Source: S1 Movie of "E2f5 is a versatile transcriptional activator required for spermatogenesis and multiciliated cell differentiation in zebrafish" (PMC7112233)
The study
The authors make zebrafish mutants of the transcription factors E2f5 and E2f4 and examine, among other things, ciliated cells in the pronephros (the larval kidney).

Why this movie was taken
It is the wild-type reference for cilia motility; a companion movie films an e2f4;e2f5 double mutant the same way. It shows a living, anaesthetised wild-type larva, 5 days post-fertilization, treated with PTU from 24 h to prevent pigment. The region is the proximal straight tubule of the pronephros. There is one panel, in greyscale, with no fluorescent label described; it appears to be transmitted light. It was filmed with a 100x oil objective and a high-speed camera at 500 frames per second; the stated playback is 25 frames per second. The printed text is mirror-reversed, so the image appears flipped left to right. The printed clock runs from -5858.2 to -4738.1 ms, about 1.12 s; about half the file's frames are repeats, so distinct frames are about 4 ms apart. There is no scale bar and no structure is labelled.

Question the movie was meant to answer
Do cilia in the tubule move, and if so, what is the pattern of their movement?

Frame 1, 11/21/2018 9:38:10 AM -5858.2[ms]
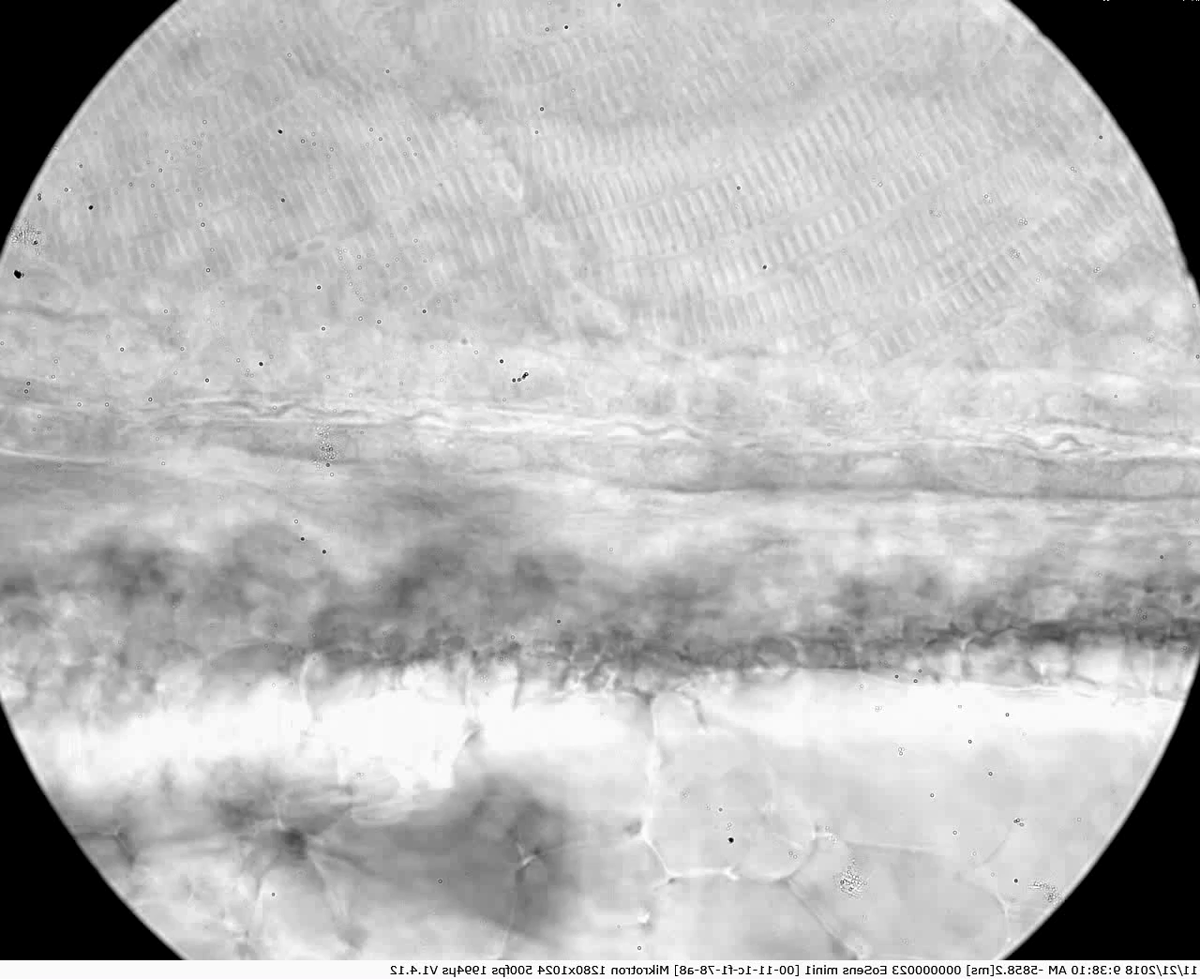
The pronephric tubule, the larval kidney's duct, should carry filtrate from the glomerulus toward the cloaca while its epithelium recovers solutes. In zebrafish generally, the proximal straight tubule mixes multiciliated cells, each with about 15 motile 9+2 cilia, with transporting cells that bear single cilia (PMC9844391). Dynein-driven bending of these axonemes helps propel the fluid, and failure of motility commonly leads to distended, cystic tubules. E2f4 and E2f5 act with Multicilin to switch on genes for making many basal bodies (PMC11545745), so this wild-type larva sets the baseline against which the double mutant's cilia can be judged.

The tubule probably runs lengthwise beneath the trunk muscle, whose myofibrils are identifiable by their sarcomere striations. Along its narrow lumen lie fine, undulating lines, most likely ciliary bundles lying along the tube's axis and visible through refractive contrast; the paler tissue flanking them is probably tubule epithelium. The darker granular tissue and large polygonal cells farther from the muscle cannot be identified with confidence.

The lumen looks narrow, with no obvious cyst in this stretch. The bends fit cilia caught mid-wave, but immotile, curved cilia could look similar here. Only displacement of the bends in later frames, which the printed clock places 2 ms apart, can establish beating, its direction and its rhythm.

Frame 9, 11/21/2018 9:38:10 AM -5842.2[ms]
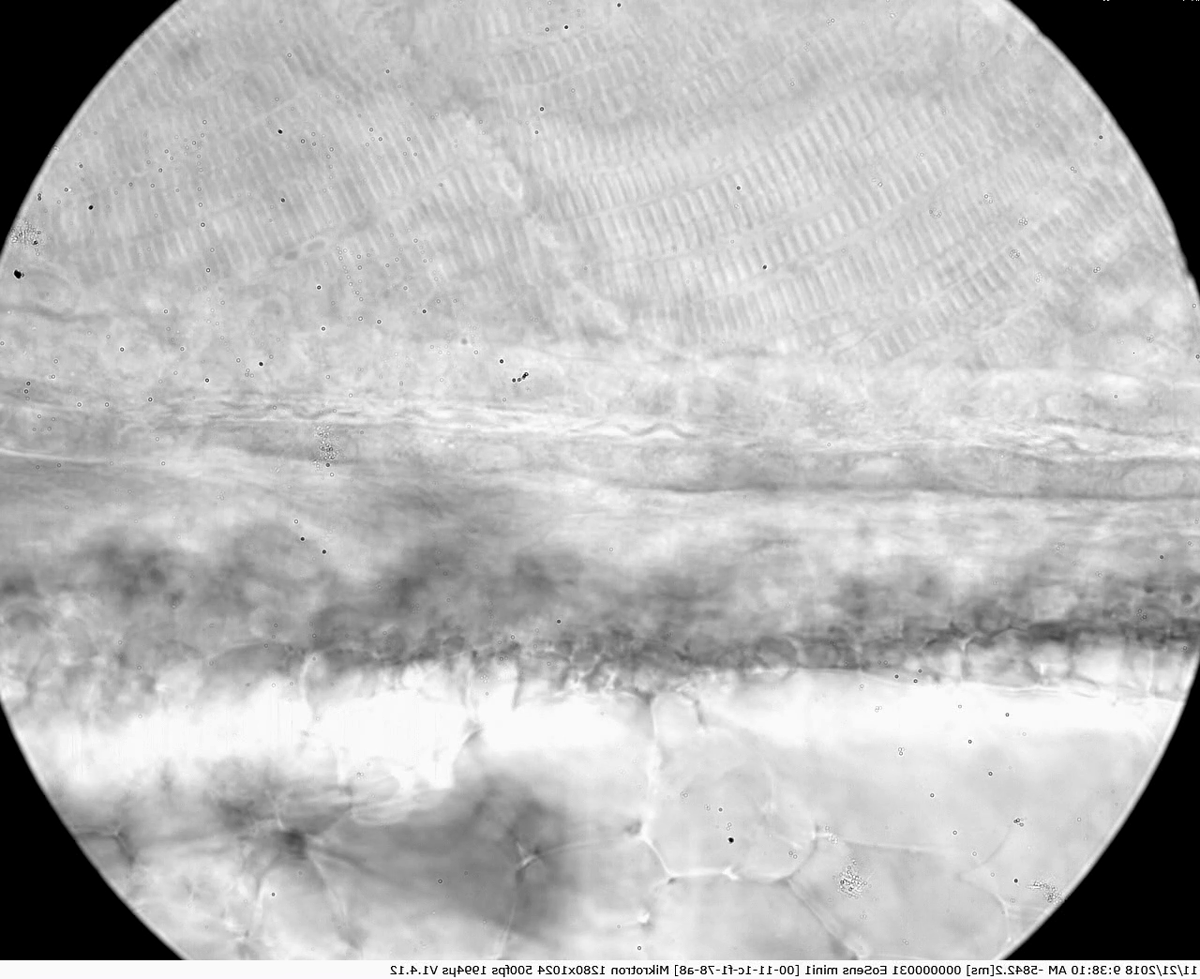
The cilia in the tubule are motile. Over 16 ms the bends on the midway ciliary line do not simply change shape but slide along it: one crest moves about 4 µm toward the far stretch, taking two sarcomeres of the neighbouring muscle as about 4 µm (optimal length about 2 µm in zebrafish larvae, PMC4814503). Bends farther along take new shapes and positions too. The sarcomere striations and tubule wall stay in register, so neither muscle contraction nor drift of the larva explains the change, and the immotile, curved-cilia alternative fails.

Underneath, dynein arms are probably sliding the doublet microtubules within each axoneme, and the axoneme's constraints turn that sliding into a bend that travels. Several cilia of one multiciliated cell may bend together as a bundle, although single axonemes are not resolved here.

Motile cilia in the zebrafish central canal averaged about 17 Hz at 25 h (PMC9270974); if pronephric cilia were similar, this interval would hold only part of a cycle. No full repeat has been seen yet, so the rhythm is open, and no flow of fluid is directly visible.

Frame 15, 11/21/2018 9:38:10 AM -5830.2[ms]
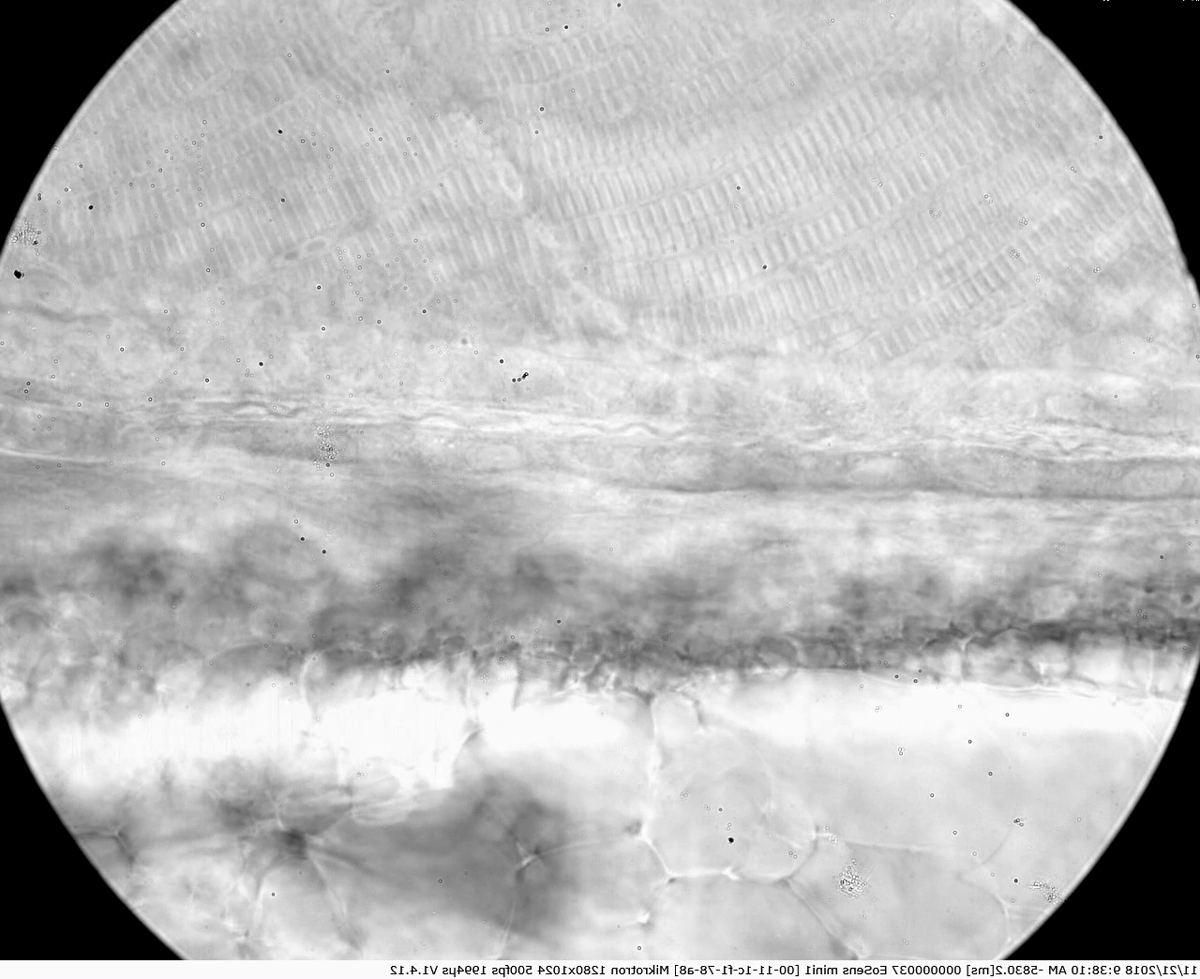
The midway cilia complete their first visible cycle. About 22 ms after the start of the record the crests stand where they began, and they then move on toward the far stretch as before, with a new crest entering behind them. One repeat every 22 ms is about 45 beats per second, which a second repeat would have to confirm.

Activity is not spreading along the tubule: the near, midway and far stretches have all been moving since the record began, and they change as much per millisecond now as before. In the far stretch, the strong curve gives way to shallower, closely spaced undulations, while the near stretch carries bends throughout. Different stretches hold different shapes at the same instant, so the cilia are not all in one phase of the stroke. The muscle striations and tubule wall stay put.

This fits bends passing along axonemes as dynein activity switches between opposing sides, with separate bundles probably at different points in their cycles. Fluid transport remains inferred.

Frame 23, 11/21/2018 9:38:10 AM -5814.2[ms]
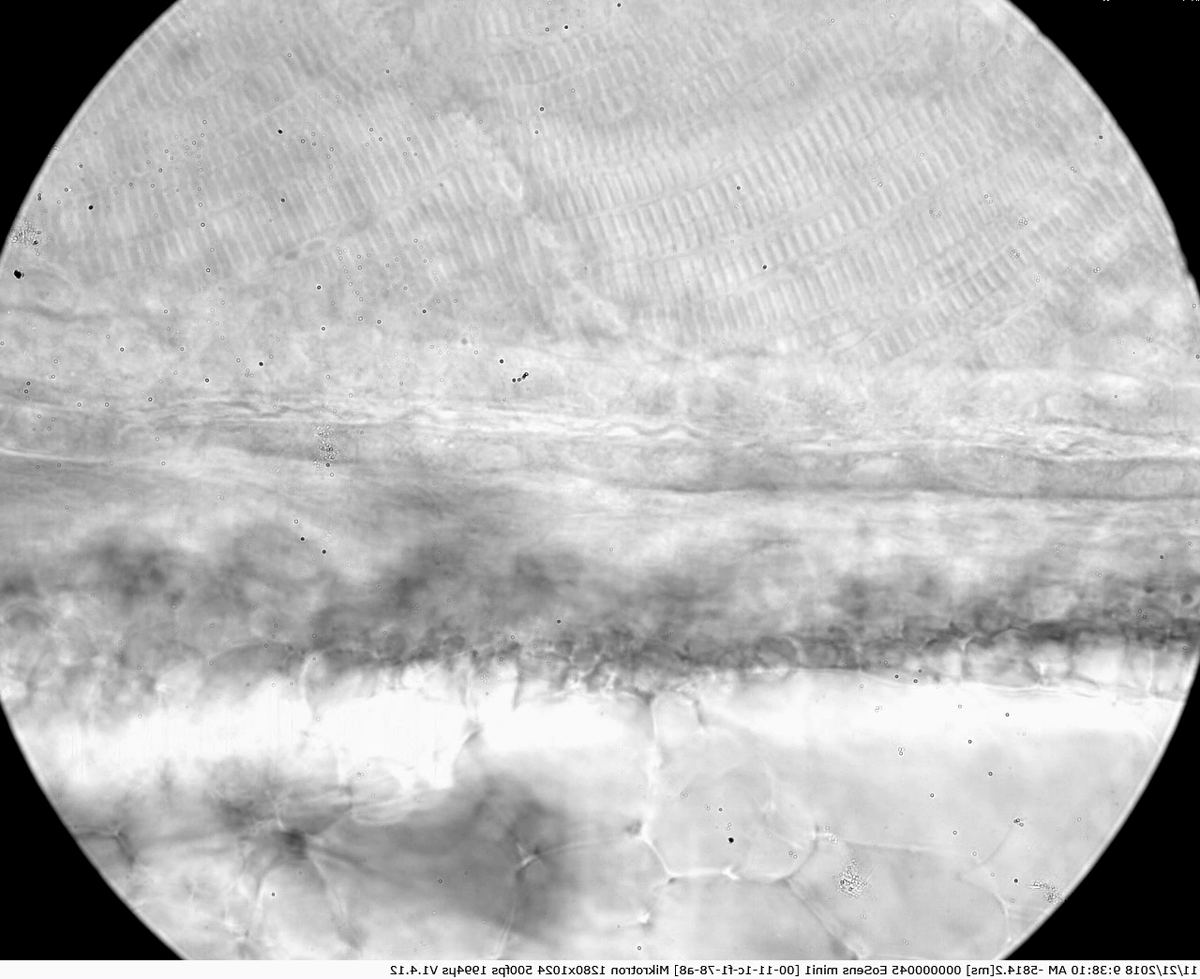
The midway cilia finish a second cycle. During these 16 ms a crest keeps moving toward the far stretch, the next one follows it, and by the end the crests occupy the same positions as at the start of the record, 44 ms earlier. The same shape had already returned at 22 ms, so 44 ms is two beats, not one, and the rate is about 45 Hz.

In the far stretch, the closely spaced undulations give way to broader, more separated curves, perhaps because more than one bundle lies there. The near stretch keeps bending with undiminished size.

The orderly passage of crests supports bends propagating along axonemes, as dynein-driven sliding moves along the cilium. A bundle tilting through focus could change the contrast of a crest, but would not carry successive crests along the line in the same direction. The direction cannot yet be tied to filtrate flow, because no particle is seen moving.

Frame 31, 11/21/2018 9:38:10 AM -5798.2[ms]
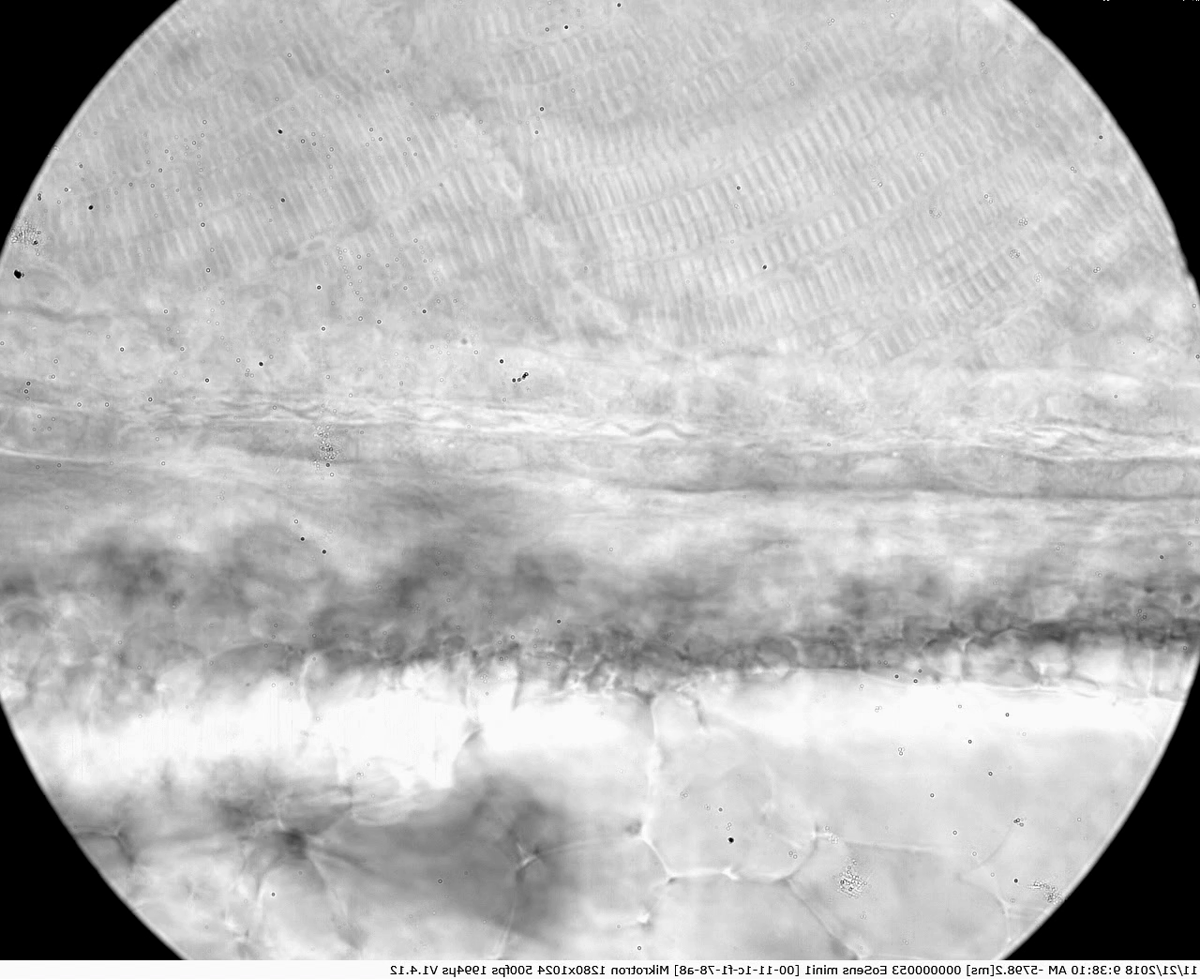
The midway cilia keep sending bends toward the far stretch, and the travelling wave is now clear. The crest present 16 ms ago moves on along the line, and a following crest appears behind it on the side of the near stretch and takes the same path. Crests succeed one another every 22 ms, so the 16 ms since the last note cover about three quarters of a beat and the wave shape now matches the one seen 22 ms and 44 ms earlier. The wall, the muscle and the granular tissue beyond the tubule hold still, so the tubule is not being squeezed or dragged.

The near stretch and the weaker active stretches between it and the far one carry their bends the same way, at roughly 0.4 to 0.5 µm per ms if a sarcomere is about 2 µm. Dynein-driven sliding is probably starting fresh bends at the ciliary bases as earlier ones move toward the tips, which would place the bases on the near side of each bundle. Fluid flow is still not visible.

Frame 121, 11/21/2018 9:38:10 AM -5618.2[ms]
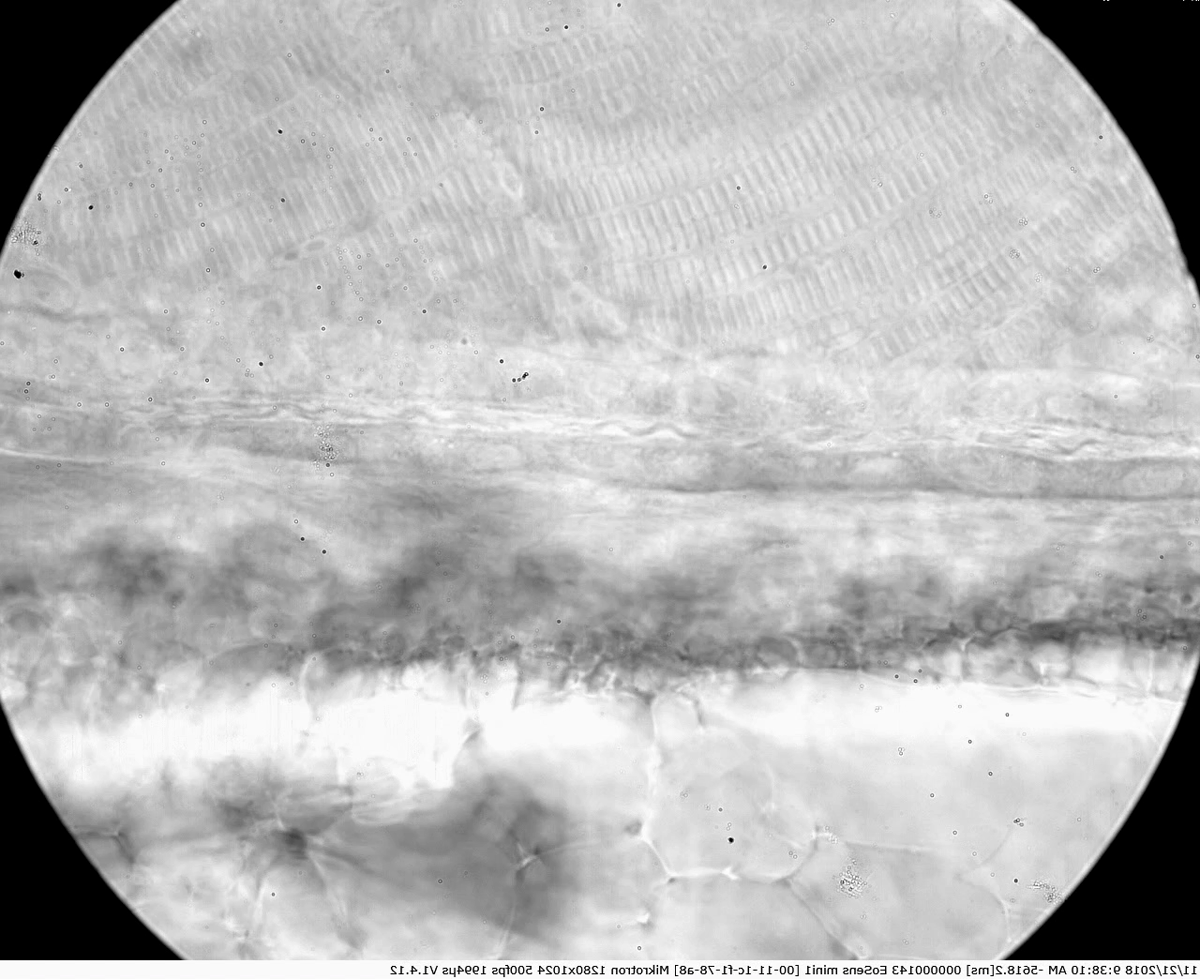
The cilia keep beating along the tubule for another 180 ms, about eight beats of the midway line, whose crests arrive regularly every 22 ms. Besides the near, midway and far stretches, two weaker ones lie between them, and all carry bends toward the far end. Their rates differ: about 45 Hz in the near and midway stretches, near 41 Hz in the stretch between these two, and near 52 Hz in the one between midway and far. Neighbouring bundles therefore slip in and out of step, so the tubule is not driven by one common rhythm.

Such persistence probably reflects a steady ATP supply to the axonemal dyneins and cilia firmly anchored by their basal bodies, so that bends recur while the cells stay put. Each stretch probably holds the cilia of one or a few multiciliated cells. The epithelium and lumen show no visible change in width, and the striated muscle holds its position, so beating continues without the tubule wall contracting. Fluid flow remains unseen.

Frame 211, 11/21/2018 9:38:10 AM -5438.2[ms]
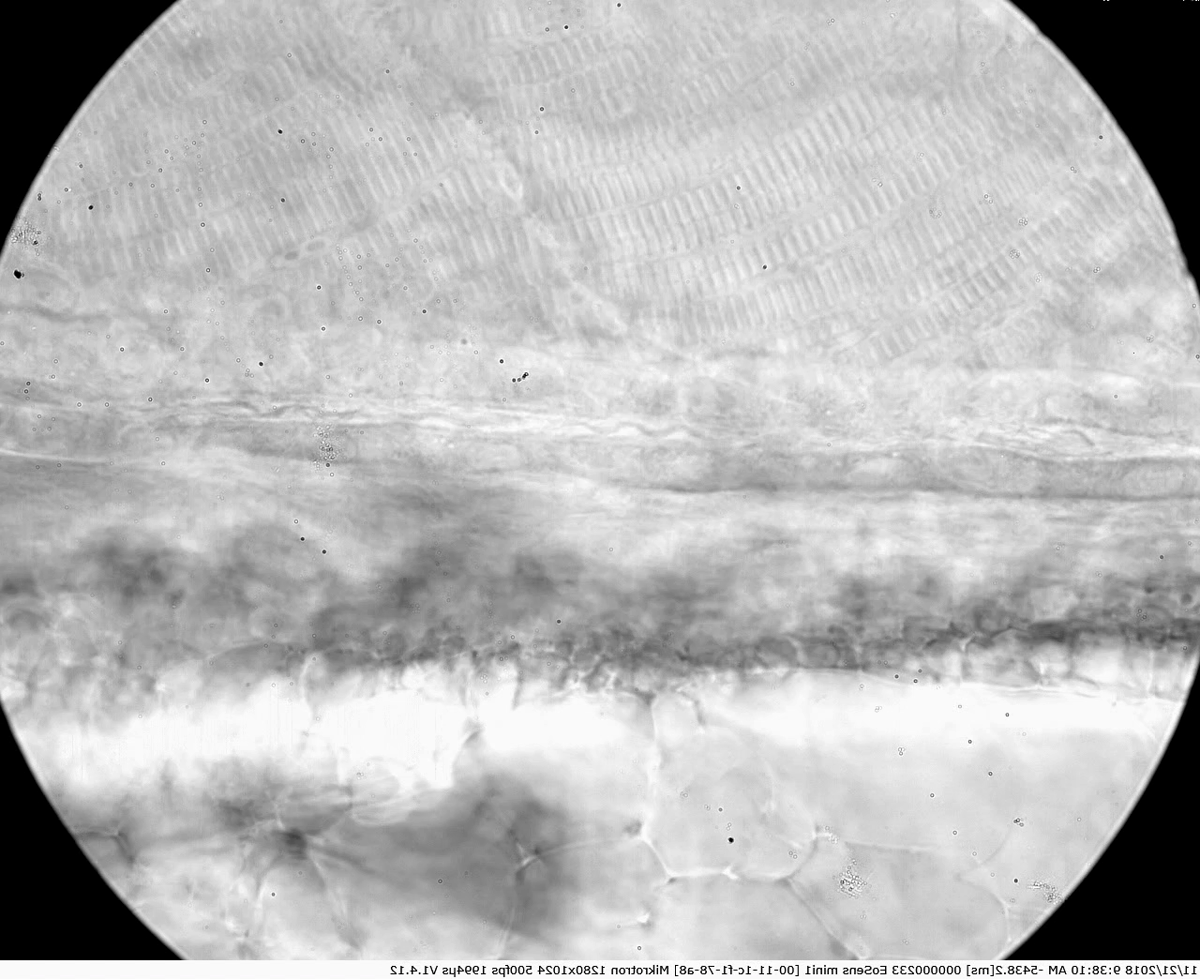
The cilia are still beating after another 180 ms, with no sign of slowing, and the tubule around them has not changed. The midway line carries a regular train of bends at 45 Hz, one crest every 22 ms, and never goes flat; at this instant two crests stand along it. In the far stretch, two ciliary lines bow apart around a spindle-shaped gap. That gap opens and closes less regularly, and similar far-stretch shapes return only roughly, at about 20 ms.

The parting lines are probably strands or bundles bending out of phase, perhaps from different multiciliated cells, though bundles overlapping in depth could look alike. Two rates in the far stretch, near 44 and 51 Hz, favour at least two separate bundles, which would explain why their combined shape never repeats exactly. Epithelium, lumen width and muscle striations hold steady, so dynein-driven axonemal bending still accounts for the motion. Fluid flow remains unseen.

